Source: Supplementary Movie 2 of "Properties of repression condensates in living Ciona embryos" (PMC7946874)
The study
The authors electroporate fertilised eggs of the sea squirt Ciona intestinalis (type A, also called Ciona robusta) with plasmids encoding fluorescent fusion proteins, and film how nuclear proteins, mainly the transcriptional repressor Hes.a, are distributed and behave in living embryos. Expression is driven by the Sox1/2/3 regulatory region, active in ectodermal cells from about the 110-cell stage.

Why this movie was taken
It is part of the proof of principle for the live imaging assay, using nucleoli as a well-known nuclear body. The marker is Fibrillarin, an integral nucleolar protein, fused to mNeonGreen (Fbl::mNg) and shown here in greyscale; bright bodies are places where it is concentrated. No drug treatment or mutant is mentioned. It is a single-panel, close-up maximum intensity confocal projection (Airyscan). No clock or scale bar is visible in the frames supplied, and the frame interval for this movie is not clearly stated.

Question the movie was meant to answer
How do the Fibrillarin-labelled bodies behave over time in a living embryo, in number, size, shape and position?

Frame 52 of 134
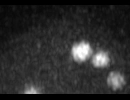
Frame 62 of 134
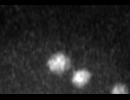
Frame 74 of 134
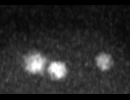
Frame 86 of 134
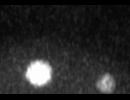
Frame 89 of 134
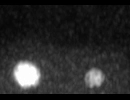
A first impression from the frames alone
One Fibrillarin body is persistently dimmer, more mobile and non-fusing, so it may differ in identity or composition. The frames show this body remaining dimmer than a neighbour of similar width for much of the movie, most clearly side by side at frame 54, where the two come edge to edge without merging. It also wanders most: near the distant nucleolus at frame 31, beside the pair at frame 54, well away by frame 73. Bodies of one composition sharing one nucleoplasm should reach similar concentrations, unless they differ in rDNA activity or scaffold. Fibrillarin is also a known component of Cajal bodies in other cells. Inference: this could be a Cajal-like body, or a nucleolus with little or no active rDNA, rather than an equivalent nucleolus. Persistent depth difference is the main alternative.

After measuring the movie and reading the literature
One nucleolus glows dimmer and moves more
In each of two sea squirt nuclei filmed, one nucleolus-like body stays dimmer than the others, but these flattened movies cannot tell whether it is a different kind of body, a weaker nucleolus, or simply one that is thinner or deeper.

The tests that would settle this, a depth-resolved stack and a polymerase I, rDNA or coilin marker, do not exist in these files. What follows is what the projections show and no more.

Nucleoli form on ribosomal gene clusters; Ciona has three, so a diploid nucleus can show up to six (source). The first reader saw that one body, C, is dimmer than its neighbour B, wanders and never fuses, and proposed a Cajal-like body or inactive nucleolus.

Seen. C is dimmer than B in 38 of 39 measurable frames, with median ratios of 0.55-0.72. At matched width and time it is 0.68 of trend, while A, B and D lie at 0.96-1.04: one outlier of four bodies. So visible width is not the cause. C also moves most in frames 22-51. Against the observation: C outshines B at frame 53, and is dimmer than A in only 5 of 8 frames in 36-43.

Untested: the cause. Each value is a maximum projection of a body about half a micrometre wide at unknown depth. A, an undisputed nucleolus, fell from 155 to 92 and recovered within ten frames, and A+B saturated abruptly on fusing, so projected brightness is not concentration. C's own signal later reaches B's earlier range.

Motion and non-fusion carry little weight. Human nucleoli slow and coordinate before fusing and otherwise move independently (PMC6879204), so beside the pre-fusion A-B pair a free nucleolus looks mobile. C was next to B for about four frames; A and B were that close in 26 frames before merging. In Movie 9 a dim mutant Hes.a droplet does fuse with a bright one, though that is another protein.

Repeat. In the only other Fibrillarin movie, one of six bodies is dimmest in 45 of 45 six-body frames. That makes 2 of 2 nuclei with one persistent dim body. Its mobility ranks first or second of six but leads in only 38-51% of bootstraps, so the dim-and-mobile combination is not confirmed. Being one of six, the expected number, it is more likely a minor nucleolus than an extra Cajal-like body; that is inference, as loci were not labelled.

In print. The source says nucleoli vary in size and pictures a dim one in Fig. 1d without comment. It plots no per-body brightness or mobility.

Verdict. A real difference in projected brightness, cause unknown. Most likely an ordinary nucleolus that is thinner, deeper or on a smaller cluster (about 70%); truly lower Fibrillarin concentration about 22%; Cajal-like body about 4%.

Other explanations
1. Depth or z-sampling alone (included above, about 30 of the 70 points). For: C wider and lower than B to frame 53, integrated signal 0.80-0.86. Against: later narrower with half the signal. Untestable without z.
2. Truly lower Fibrillarin concentration, for example less active rDNA (about 22%). For: width-matched outlier 1 of 4 bodies here; 2 of 2 Fibrillarin nuclei have a persistent dim body. Against: no rDNA or polymerase I marker; C's signal climbs to B's earlier range; axial size unknown.
3. Cajal-like body (about 4%). For: Fibrillarin occurs in Cajal bodies elsewhere (established); C is more mobile in Movie 2. Against: nucleolus-sized, grows with the others; the Movie 1 dim body is within the expected six, and its extra mobility is not significant. No coilin data; one search found no ascidian coilin paper.
4. Pure artefact such as bleaching, saturation or display scaling (about 4%). Against: C/B compared in the same frames, B mostly unsaturated. Saturation does invalidate C against F after frame 81.

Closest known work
Nearest: PMC7946874 (opened; source). Same system; unequal nucleoli stated and a dim one pictured. Left as new: only that one body stays dim over time (38/39 frames against B; 45/45 in Movie 1) and is off the width-matched trend.
PMC6879204 (opened, eLife 2019): human nucleoli move independently unless about to fuse, when they slow and coordinate. Explains static A-B and a wandering C. Differs: human cells, no dim body.
PMC8613291 (opened): simulated chromatin network makes separate nucleoli metastable, so non-fusion needs no special identity.
PMC3388055 (opened): C. elegans embryo Fibrillarin foci of varying intensity, Cajal or prenucleolar identity left open; later nucleoli are equal. Differs: fixed, before nucleologenesis.
PMC7153946 (opened): Drosophila rDNA loci differ in activity. Precedent only; RNA FISH, not Fibrillarin.

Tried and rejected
In-plane size as the whole cause: rejected. Dimness with mobility as a repeatable pair: not established in Movie 1. C against saturated F: unusable. First Movie 1 tracker gave noise tracks, discarded and redone. Movie 1 similar-area pair ratio (median 0.90, 5th percentile 0.69) is affected by clipping; C/B of about 0.65 lies at or beyond its low tail, which goes against calling C entirely typical. C poorly measurable in frames 54-65 (overlap, field edge). Frame interval of Movie 2 not established. Searches 15, 16, 28 found no paper on nucleoli of different Fibrillarin concentration in one live nucleus; a few keyword searches do not prove absence.

